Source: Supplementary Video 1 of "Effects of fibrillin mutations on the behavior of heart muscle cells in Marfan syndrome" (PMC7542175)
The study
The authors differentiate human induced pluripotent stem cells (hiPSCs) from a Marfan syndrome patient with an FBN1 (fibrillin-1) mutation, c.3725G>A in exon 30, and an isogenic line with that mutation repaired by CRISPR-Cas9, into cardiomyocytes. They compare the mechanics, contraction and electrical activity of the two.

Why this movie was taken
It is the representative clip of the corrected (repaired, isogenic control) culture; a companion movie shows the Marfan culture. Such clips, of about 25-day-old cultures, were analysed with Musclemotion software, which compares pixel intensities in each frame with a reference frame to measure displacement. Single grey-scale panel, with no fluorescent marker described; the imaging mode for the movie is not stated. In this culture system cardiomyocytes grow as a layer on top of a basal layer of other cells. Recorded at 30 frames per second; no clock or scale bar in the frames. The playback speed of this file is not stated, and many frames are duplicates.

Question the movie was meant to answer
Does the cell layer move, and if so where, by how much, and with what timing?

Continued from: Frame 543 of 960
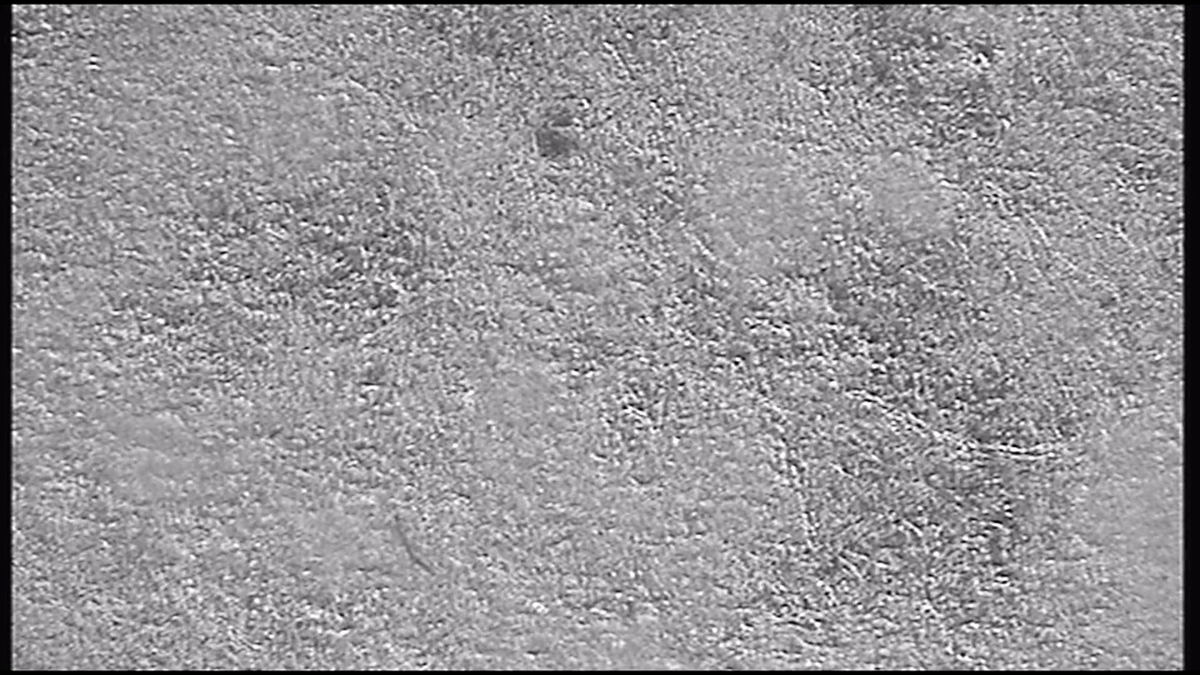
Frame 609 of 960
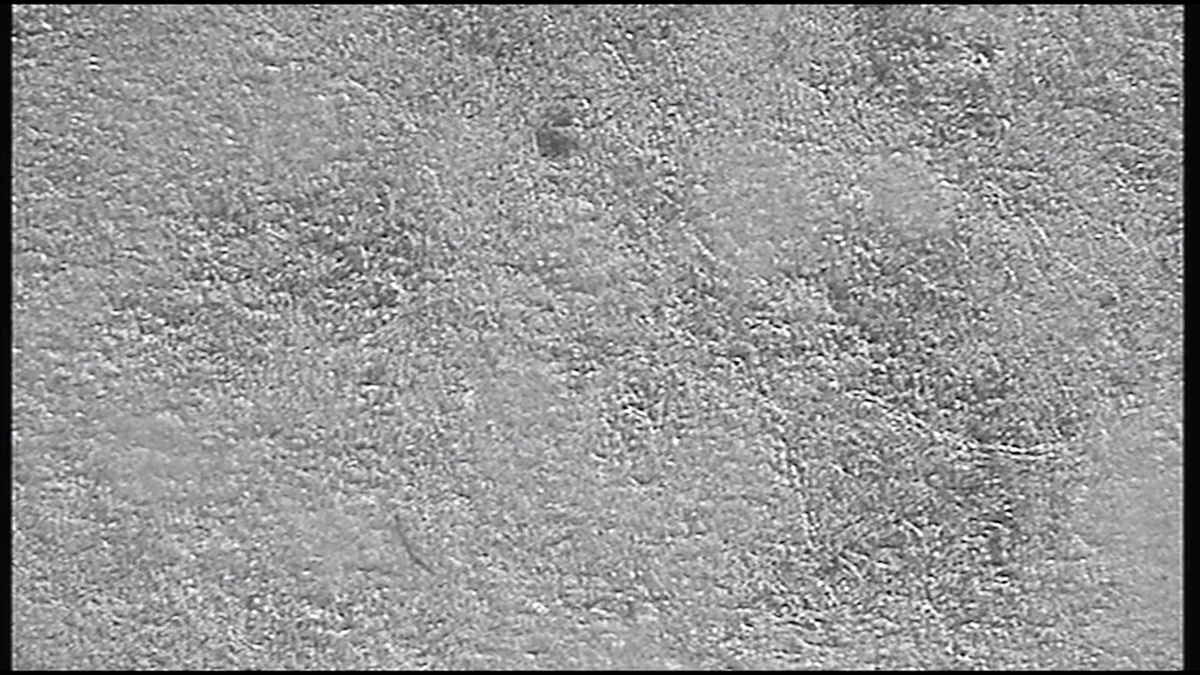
The cardiomyocytes contract for a ninth time, near frame 557, then rest for the remainder of the interval. The layer is moving by frame 555; the ridges are clearly flattened at frame 557 and nearly recovered by frame 565. The overall movement matches the earlier beats within a few percent, so calcium release and force show no sign of weakening or failed spread. From frame 576 to 609 the ridges, border and distant patch hold their resting positions.

The interval since the previous beat is about 68 frames, compared with 64 for the first beats, a difference now larger than the timing step. The pacemaker therefore seems to be slowing slightly, from about 28 toward 26 beats per minute in real time, while each contraction keeps its size and course. Slower diastolic depolarisation would produce this combination, since it delays the next beat without necessarily changing the shortening that follows.

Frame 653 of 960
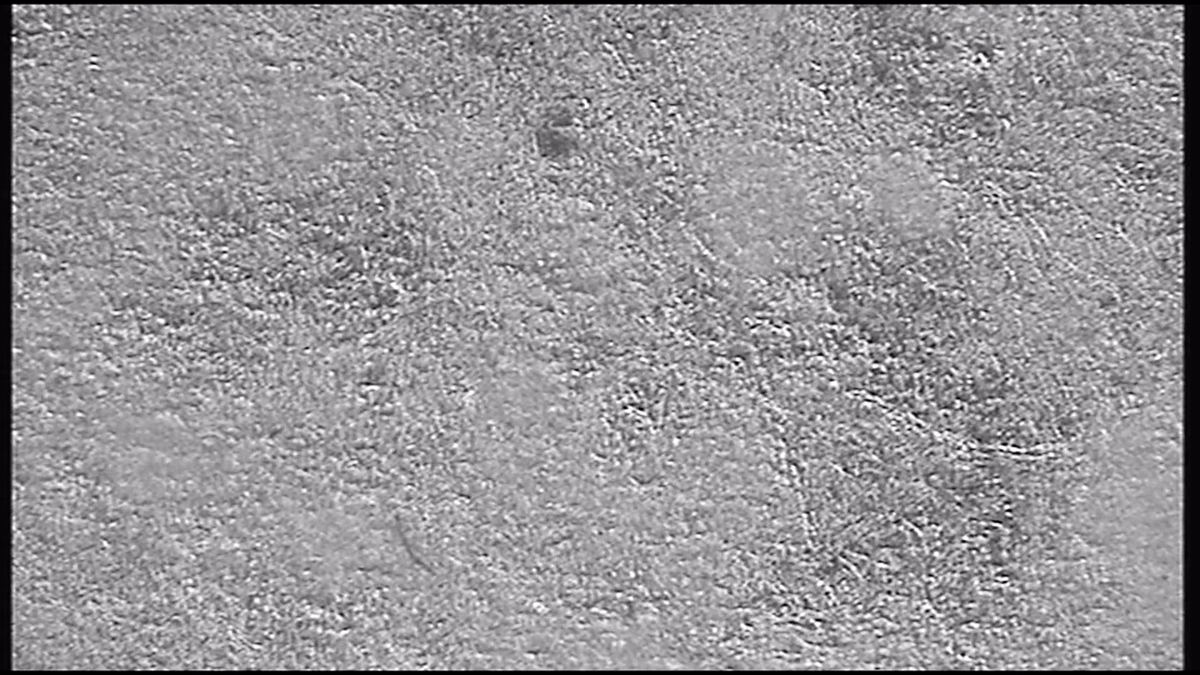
The cardiomyocytes contract for a tenth time, near frame 625, and then relax and rest. They are still at rest at frame 616. By frame 624 the curved ridges have flattened, the chain-like border of the smooth area is displaced, and granular clusters beside it have lost relief, perhaps because shortening cells tilt or pull them out of focus. By frame 631 the sheet has recovered more than halfway, and it is at rest well before frame 653. Most of the deformation therefore comes and goes within about half a second in real time, which needs quick calcium removal and cross-bridge release as well as elastic recoil.

This beat comes about 68 frames after the ninth, the same spacing as last time. The longer interval thus persists, near 26 beats per minute in real time, and no beat has been missed. One dominant pacemaker that is drifting slightly slower explains the series better than an irregular one.

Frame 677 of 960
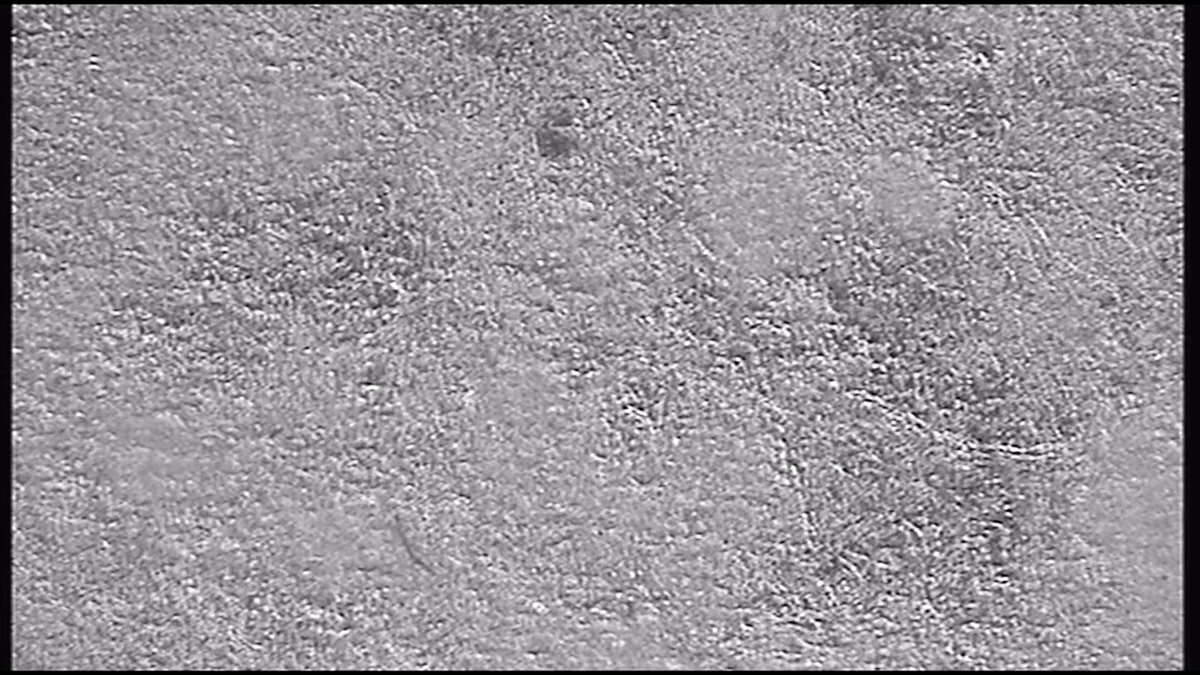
The cardiomyocytes stay relaxed throughout this interval. The curved ridges, the smooth-dense border and the distant dense patch all hold their resting positions, and the grain varies no more than its usual flicker. A beat like the last one would be unmistakable here, so this is good evidence for a true pause and against an extra beat or a delayed second contraction between regular beats.

The sheet is therefore probably in diastole, with calcium low and pacemaker-like cells drifting toward threshold. Only a trace of slow recoil can remain beside the border, so mechanical relaxation is essentially complete and most of each cycle is rest. The pause, more than the contraction, has lengthened since the early beats, which places the slowing in the approach to threshold. If the recent spacing of 68 frames holds, the next contraction should come near frame 693.

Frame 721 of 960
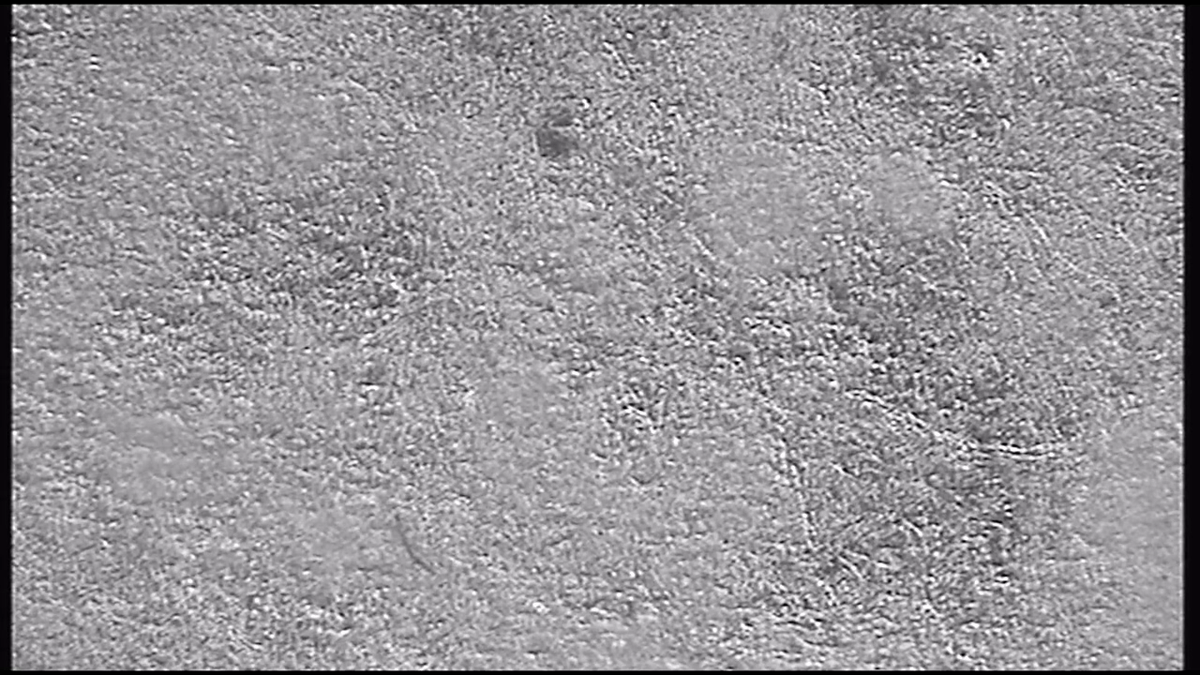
The cardiomyocytes contract on the predicted schedule, with a peak near frame 693, then relax and rest. They are still quiet at frame 684. By frame 692 the curved ridges have flattened and the grain along the chain-like border and the strip beside it has been displaced. By frame 699 recoil is well under way, and from about frame 710 to 721 the resting pattern holds. This is the eleventh beat, and its size and duration match the earlier ones.

The spacing from the previous beat is again about 68 frames, so one regular pacemaker still explains the events. Relief also fades in distant areas at frame 692, and cells there really are displaced: those on the far side of the sheet move almost as far as the smooth area's cells. Contraction therefore strains the whole visible layer, not only the dense region, although moving texture is also smoothed by compression.

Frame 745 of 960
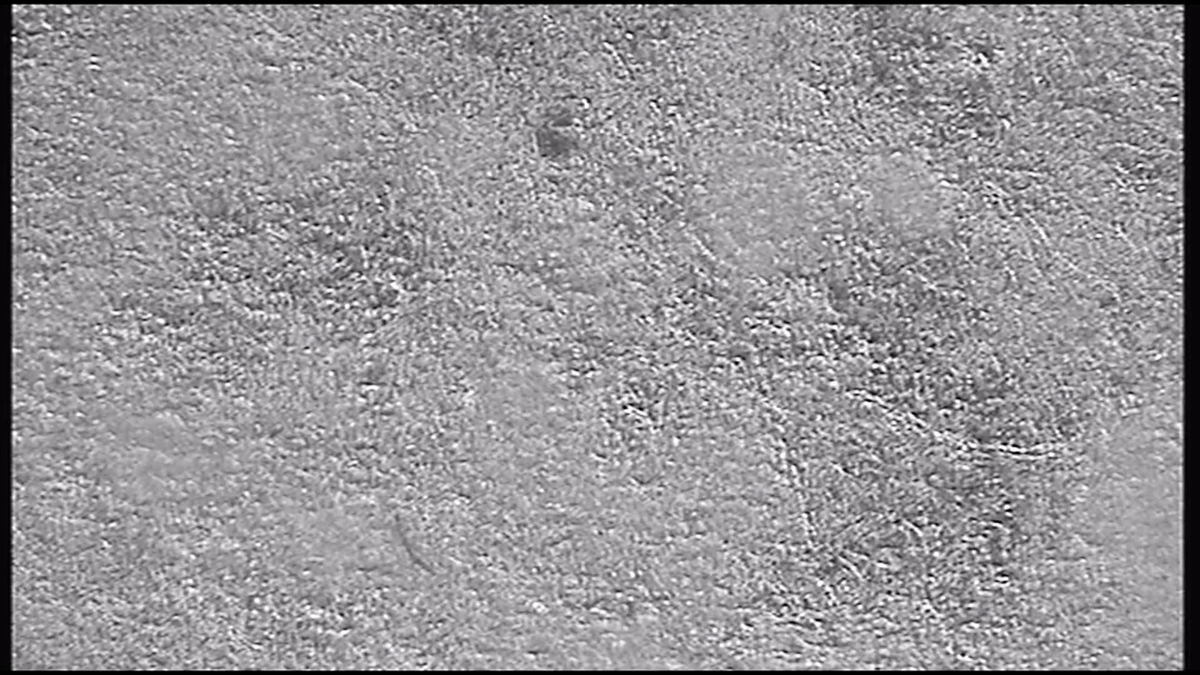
The cardiomyocytes remain relaxed throughout this interval, with no sign of an extra beat. The smooth area, the neighbouring dense region and the curved ridges keep their resting shape and spacing, and the grain changes only within its usual flicker. The sheet is probably in the same diastolic pause as after the previous beat, with pacemaker-like cells moving toward threshold.

The quiet also argues against a visible aftercontraction. In adult rabbit cardiomyocytes under strong beta-adrenergic stimulation, aftercontractions appear during diastole [PMC5805275], as overloaded stores probably release calcium spontaneously; none is evident here, although weak or local release could go unseen. The repaired cells therefore seem to finish each calcium cycle cleanly at this slow rate. With an interval of 68 frames, the next beat is due near frame 761.

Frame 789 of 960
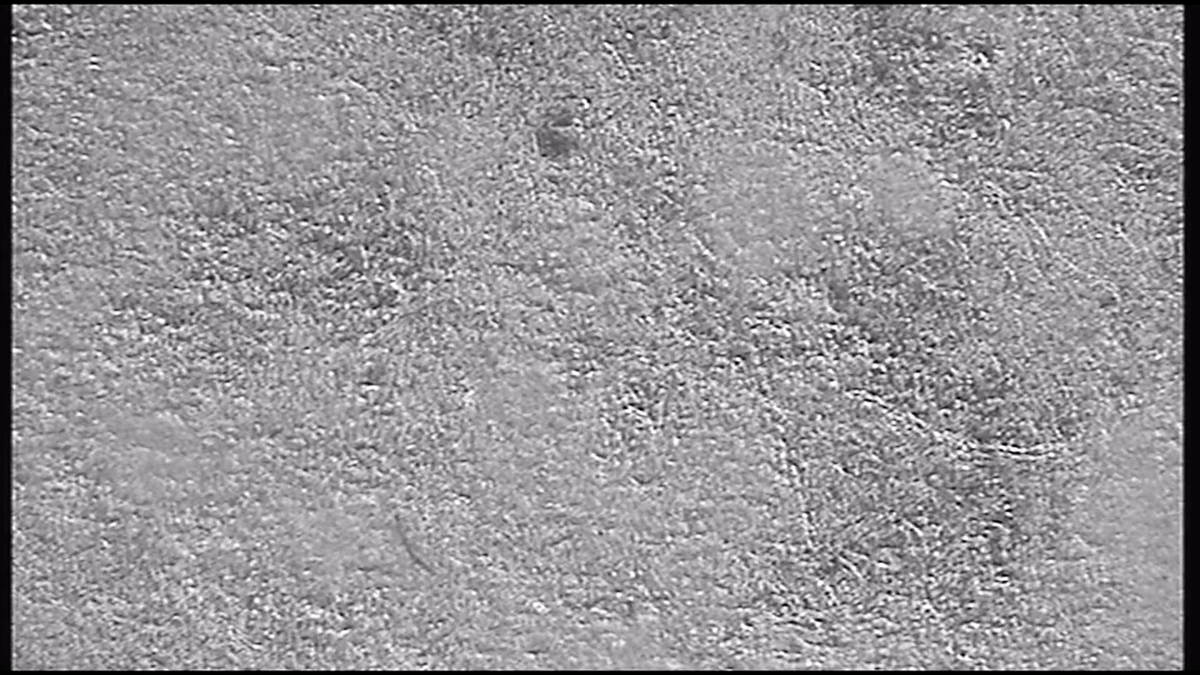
The cardiomyocytes contract for the twelfth time, near frame 761 as predicted, then relax and rest. They are quiet at frame 752. By frame 760 the chain-like border has shifted, the short streaks at its end have changed angle, and granular clusters beside the smooth area have lost relief. By frame 767 the border and streaks are on their way back, and frames 774 to 789 show the resting pattern apart from a faint, fading residue in the strip. Recoil is therefore mostly done within about half a second in real time, probably as calcium is pumped away and strained cells and matrix spring back.

The same border deforms as before, so local cell density and attachment probably fix where the sheet yields. The last four intervals are each close to 68 frames, against about 64 for the first four. The pacemaker has slowed by roughly 6%, yet each contraction moves the tissue just as far.

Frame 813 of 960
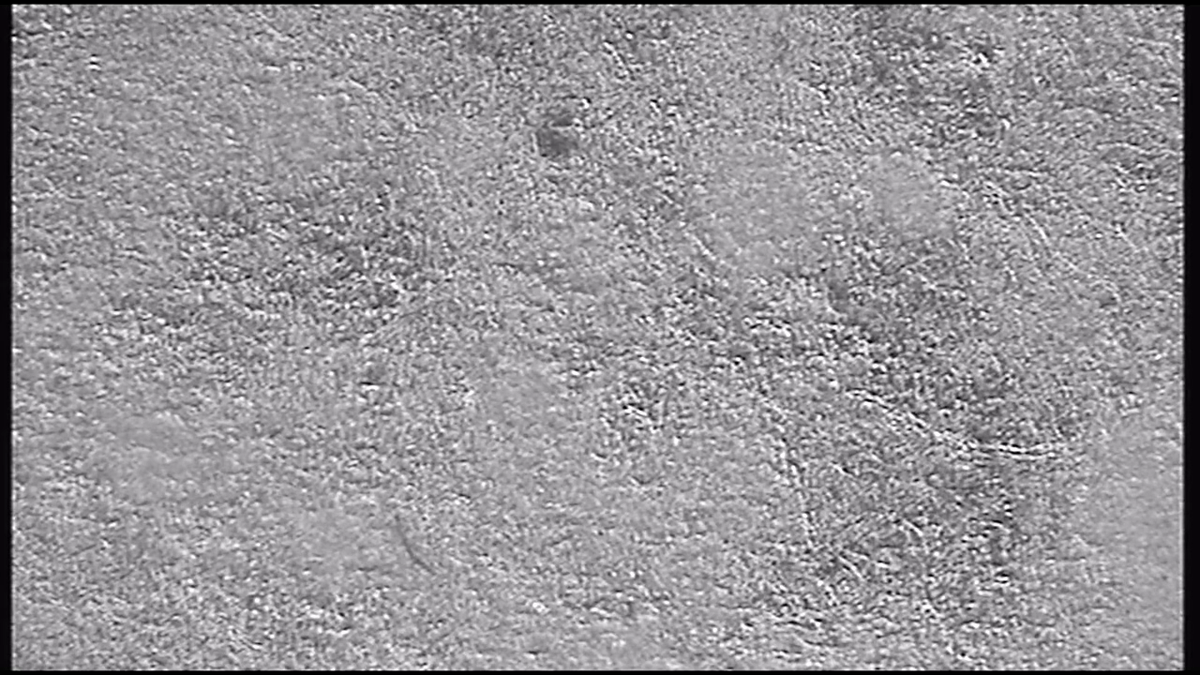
The cardiomyocytes stay relaxed through this interval, with no extra beat or late twitch. The curved ridges, the smooth area beside the dense region and the fine strands running away from it all keep their places, and the grain varies only within its usual flicker. The sheet is probably in diastole, with calcium low and pacemaker-like cells nearing threshold. A membrane that is recovering but not yet firing would look the same, because only shortening moves this texture.

The slowing of the rhythm came gradually, through intervals of about 64, 66 and then 68 frames, which looks more like drift in one pacemaker than a jump to a different one. If it has settled, the next contraction should come near frame 829.

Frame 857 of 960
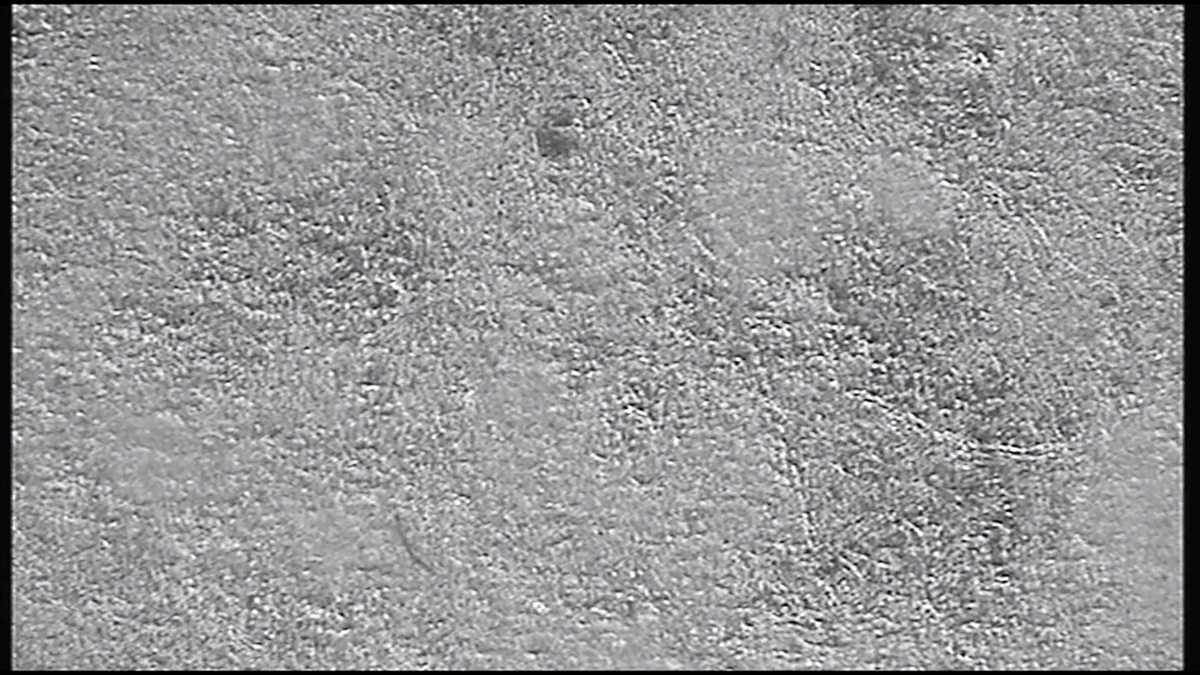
The cardiomyocytes contract again at the predicted moment, near frame 829, then relax and rest. They are still quiet at frame 820. By frame 828 the curved ridges have changed angle and the ridge farther from the border lies flatter, because its free end is drawn down while the whole bundle shifts toward the smooth-dense border. By frame 835 the ridges are nearly back, and frames 842 to 857 show the resting pattern. Calcium removal, cross-bridge release and elastic recoil are therefore mostly complete within about half a second in real time, with no visible residual shortening.

This thirteenth beat again follows the last by about 68 frames, near 26 per minute in real time, so the slower rhythm is holding. Regularity and similar deformation favour one dominant pacemaker exciting the same mechanically coupled tissue. Its site is hidden, since most of the field moves almost at once; the patch beyond the fine strands again moves about 0.07 second late, which may mark delayed conduction.

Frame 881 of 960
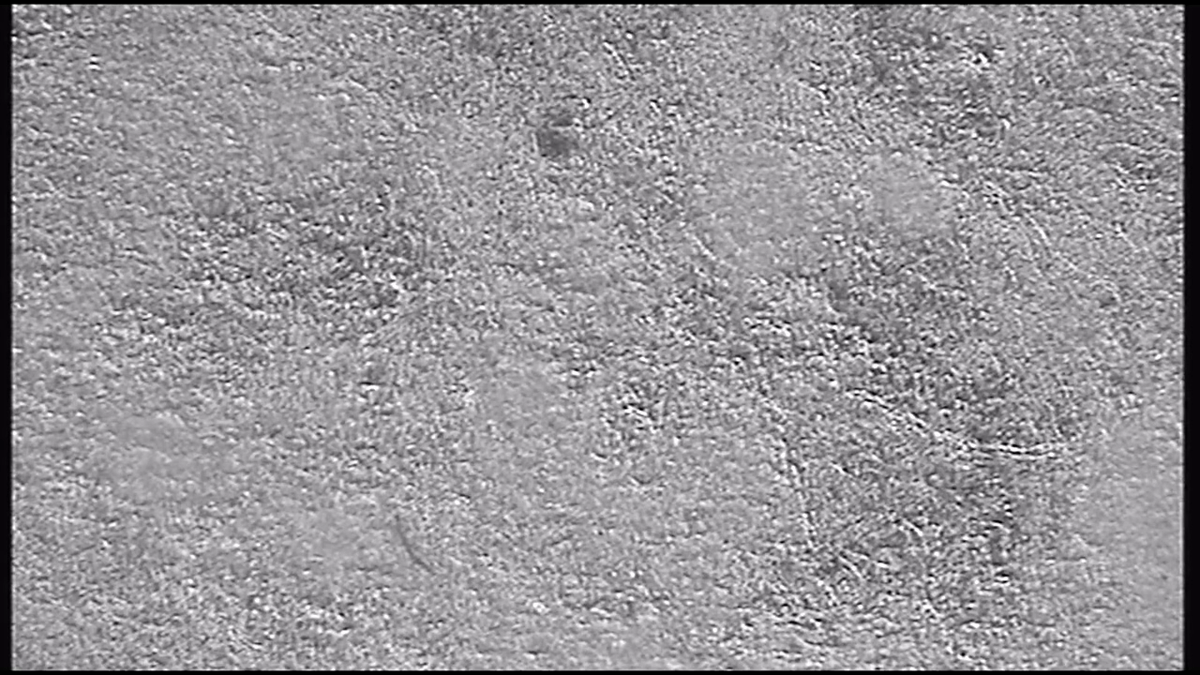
The cardiomyocytes stay relaxed throughout this interval, with no extra beat or late twitch. The distant dense patch keeps its granular clusters and its border with the smoother cells, and the curved ridges across the sheet hold their resting shape. The tissue is probably in diastole again, with calcium low and pacemaker-like cells drifting toward threshold.

The stillness of the distant patch is useful: if its cells had their own pacemaker, they could contract between the main beats, yet no separate twitch appears here. It has moved only with the rest of the sheet, within about a frame of the ridges, so it is probably either excited by the same impulse or passively tugged by it, which motion alone cannot separate. Weak local firing could still go unseen. The rhythm predicts the next contraction near frame 897.

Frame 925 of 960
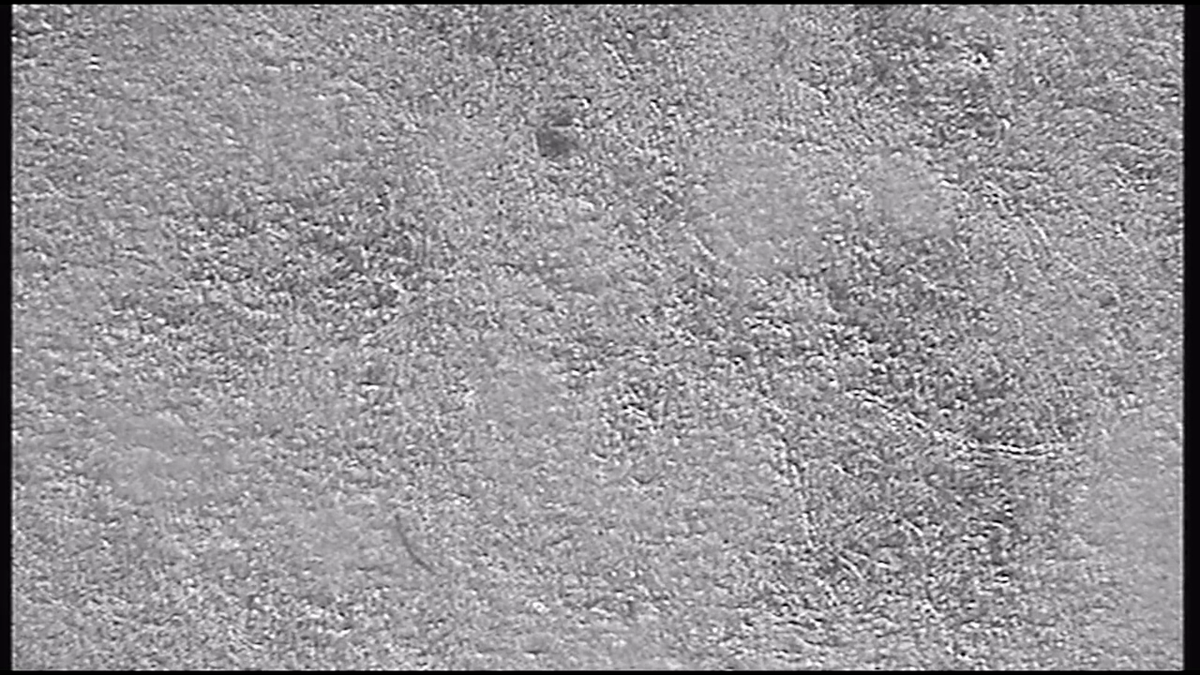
The cardiomyocytes contract again on schedule, near frame 897, then relax and rest. They are still quiet at frame 888. By frame 896 the curved ridges have flattened, the chain-like border has lost continuity and the short streaks at its end have changed angle. By frame 903 more than half of this is reversed, and frames 910 to 925 show the resting pattern but for a faint residue. Cross-bridges therefore shorten the tissue and mostly release it within about half a second in real time. Distant parts of the sheet move as well, and the fine strands shift by an amount similar to the ridges, so strain reaches well beyond the dense region, by coupled firing or passive pull.

This is the fourteenth beat, and the last six intervals are each close to 68 frames. The pacemaker thus slowed by about 6% and then held its new rate, while the force of contraction, judged by displacement, stayed the same to within a few percent. No visible residual shortening has accumulated.

